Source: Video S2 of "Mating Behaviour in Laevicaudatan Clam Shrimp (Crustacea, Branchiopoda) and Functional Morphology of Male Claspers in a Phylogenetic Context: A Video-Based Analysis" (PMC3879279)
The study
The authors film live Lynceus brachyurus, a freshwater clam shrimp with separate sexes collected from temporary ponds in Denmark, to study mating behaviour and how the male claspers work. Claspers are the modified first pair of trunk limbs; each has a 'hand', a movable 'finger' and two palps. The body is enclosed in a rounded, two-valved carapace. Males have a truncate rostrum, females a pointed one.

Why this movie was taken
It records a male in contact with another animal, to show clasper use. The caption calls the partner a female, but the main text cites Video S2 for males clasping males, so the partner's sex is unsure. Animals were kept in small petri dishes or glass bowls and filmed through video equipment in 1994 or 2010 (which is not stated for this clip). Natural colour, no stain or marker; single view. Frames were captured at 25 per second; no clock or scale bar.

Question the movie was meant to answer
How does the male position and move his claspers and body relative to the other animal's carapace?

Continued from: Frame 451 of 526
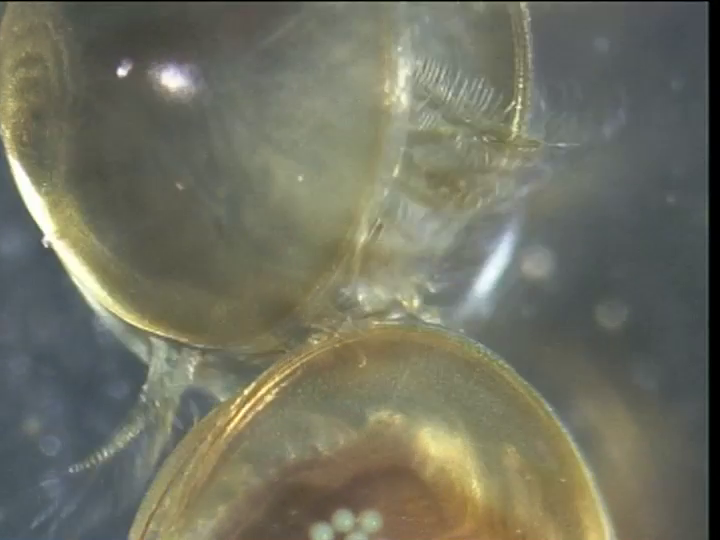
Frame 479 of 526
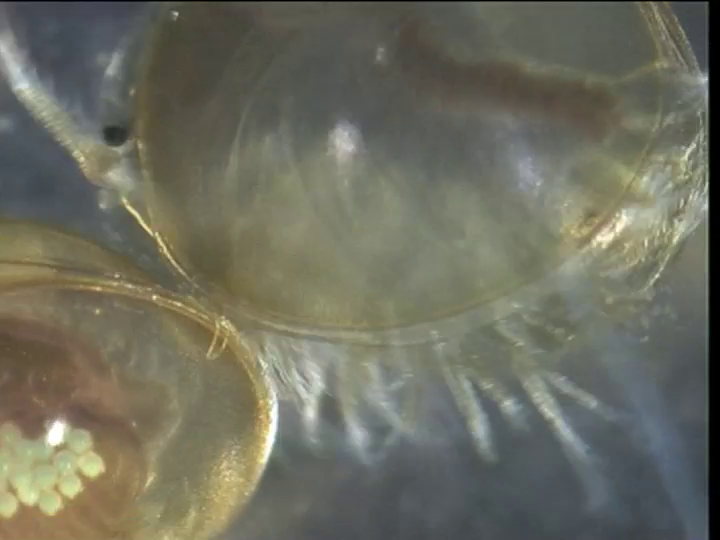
The male turns by roughly 60 degrees and takes his partner with him, so the grip again acts as a firm link while he also rolls into nearly full profile. His gut, now a clear brownish strand running to the rear, shows the turn, which is fastest about midway and slows later. The ridges along her valve turn the same way, and the contact stays on the same stretch of her rim. Long setae sweep over the front of his valve early on, and a ringed antennal branch reaches past his eye by the end, so antennal strokes probably help drive the turn.

Profile gives the best view of the hold yet. Just in front of his fringe of trunk limbs, at least two fine, curved processes cross the partner's rim and hook inward, clear and in place for the last half second. The earlier hook is thus less likely to be a mark on her valve. These are probably clasper finger or palp tips, although the hand and closure remain hidden. In another clip of this species, a clasping male's fine spines and setal tufts sit on the rim in a comparable way. Comb setae come and go in his gape, so his other limbs keep beating.

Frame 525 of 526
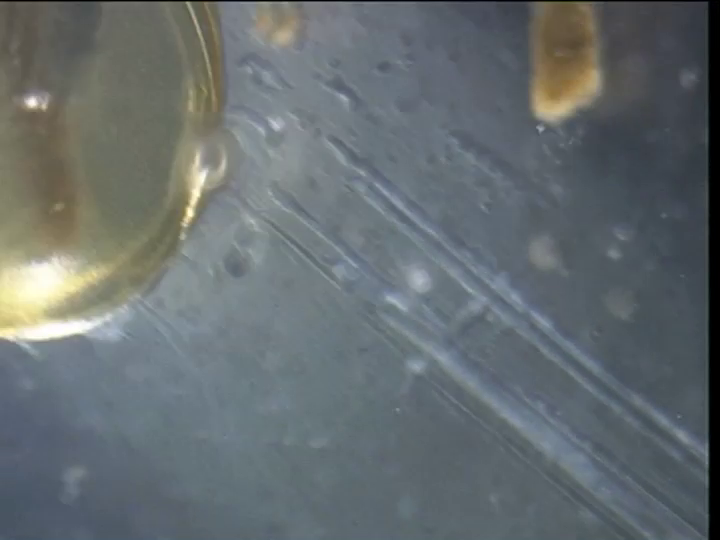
The male holds his grip through another bout of joint swimming, then the partner passes out of view. For about 0.9 seconds, the two hooked processes stay at the same place on her rim while his trunk-limb fringe fans out and draws back. Structures fixed on the margin while other limbs cycle strengthen their reading as clasper finger or palp tips, though hand and closure remain hidden.

The pair then glides with the partner's side leading, shown against fixed lines on the dish. His antennal branch is extended early on and is later hidden, so strokes probably contribute. A blunt, brownish projection briefly rests against her valve, perhaps his rostrum; the shape would suit a male.

Early on, his gut's rear end dips toward the gape and returns while his valves barely turn, so he probably flexes his trunk inside them. A fine, straight process later reaches out from his rear, probably a seta of the hind body; the beaded thread meeting it resembles the loose filaments in the dish. He finally rolls, bringing his gut nearly upright, but whether he still holds her cannot be seen.

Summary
The probable male couples to the larger brownish animal within the first 0.4 s, and the pair stays joined for about 20 s. The contact lies at the front of his ventral gape, just behind the head, where the first-limb claspers emerge, and holds the partner's free valve rim. From about 0.4 to 4 s, both animals roll around this point while he turns his underside into view. From about 4 to 11.6 s they settle into a steady hold while the trunk limbs behind it beat in rear-to-front waves, at about 1.7 per second and then gradually faster, probably sustaining feeding and respiratory flow. From about 12 s the pair rocks, glides and turns. The hold works sometimes as a hinge (about 12.4 and 14 s) and sometimes as a firm link (about 13.5, 17 and 19 s). His limb beat has by then reached about 3.5 per second, and his second antenna, stroking at about 7 per second around 16.5 to 18 s, probably helps drive the travel. By 21 s the partner is out of view, so release was not seen.

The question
The movie answers this partly. Body position is clear: he meets the partner's rim head first with the front of his gape, belly obliquely exposed (frames 105 and 311), and later pivots onto his side without moving the contact (frame 411). The head sometimes rests against the partner's valve, perhaps as a brace (frames 291 to 311). Clasper action is less clear. Two hooked processes cross the rim and stay still while other limbs beat (about frames 467 to 503), which suits finger or palp tips; Video S3 shows spines and setal tufts placed comparably at a clasping male's hold. Hand, finger closure, initial seizure and release are never resolved. His sex is inferred mainly from the hold.

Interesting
First, the limbs behind the hold double their beat, from about 1.7 per second (frames 171 to 237) through 2.5 (frames 295 to 311) to about 3.5 (frames 311 to 353), while the contact stays still. The rise starts before the pair begins to travel, and the antenna then makes about two strokes per limb beat. This suggests that clasping limbs are controlled separately from the rhythmic ones. I am confident of the speeding up, less so of the antennal rate, which has only three to four frames per stroke. High-speed filming of the same males alone and clasping would test it.

Second, the partner carries about fifteen uniform spheres (frame 411). They look like the egg clusters females carry in Video S1, so a male probably clasps an already egg-bearing female, which would conflict with a male–male reading of this clip. I am fairly confident, although the partner's rostrum and first limbs are never seen. Isolating and hatching the spheres, and checking those parts, would decide.

Third, the hold alternates between pivoting and firm coupling. The male may adjust his grip, or the water load may simply change; I am unsure. Synchronised views of the claspers and both animals' antennae would separate these and show who propels the pair.

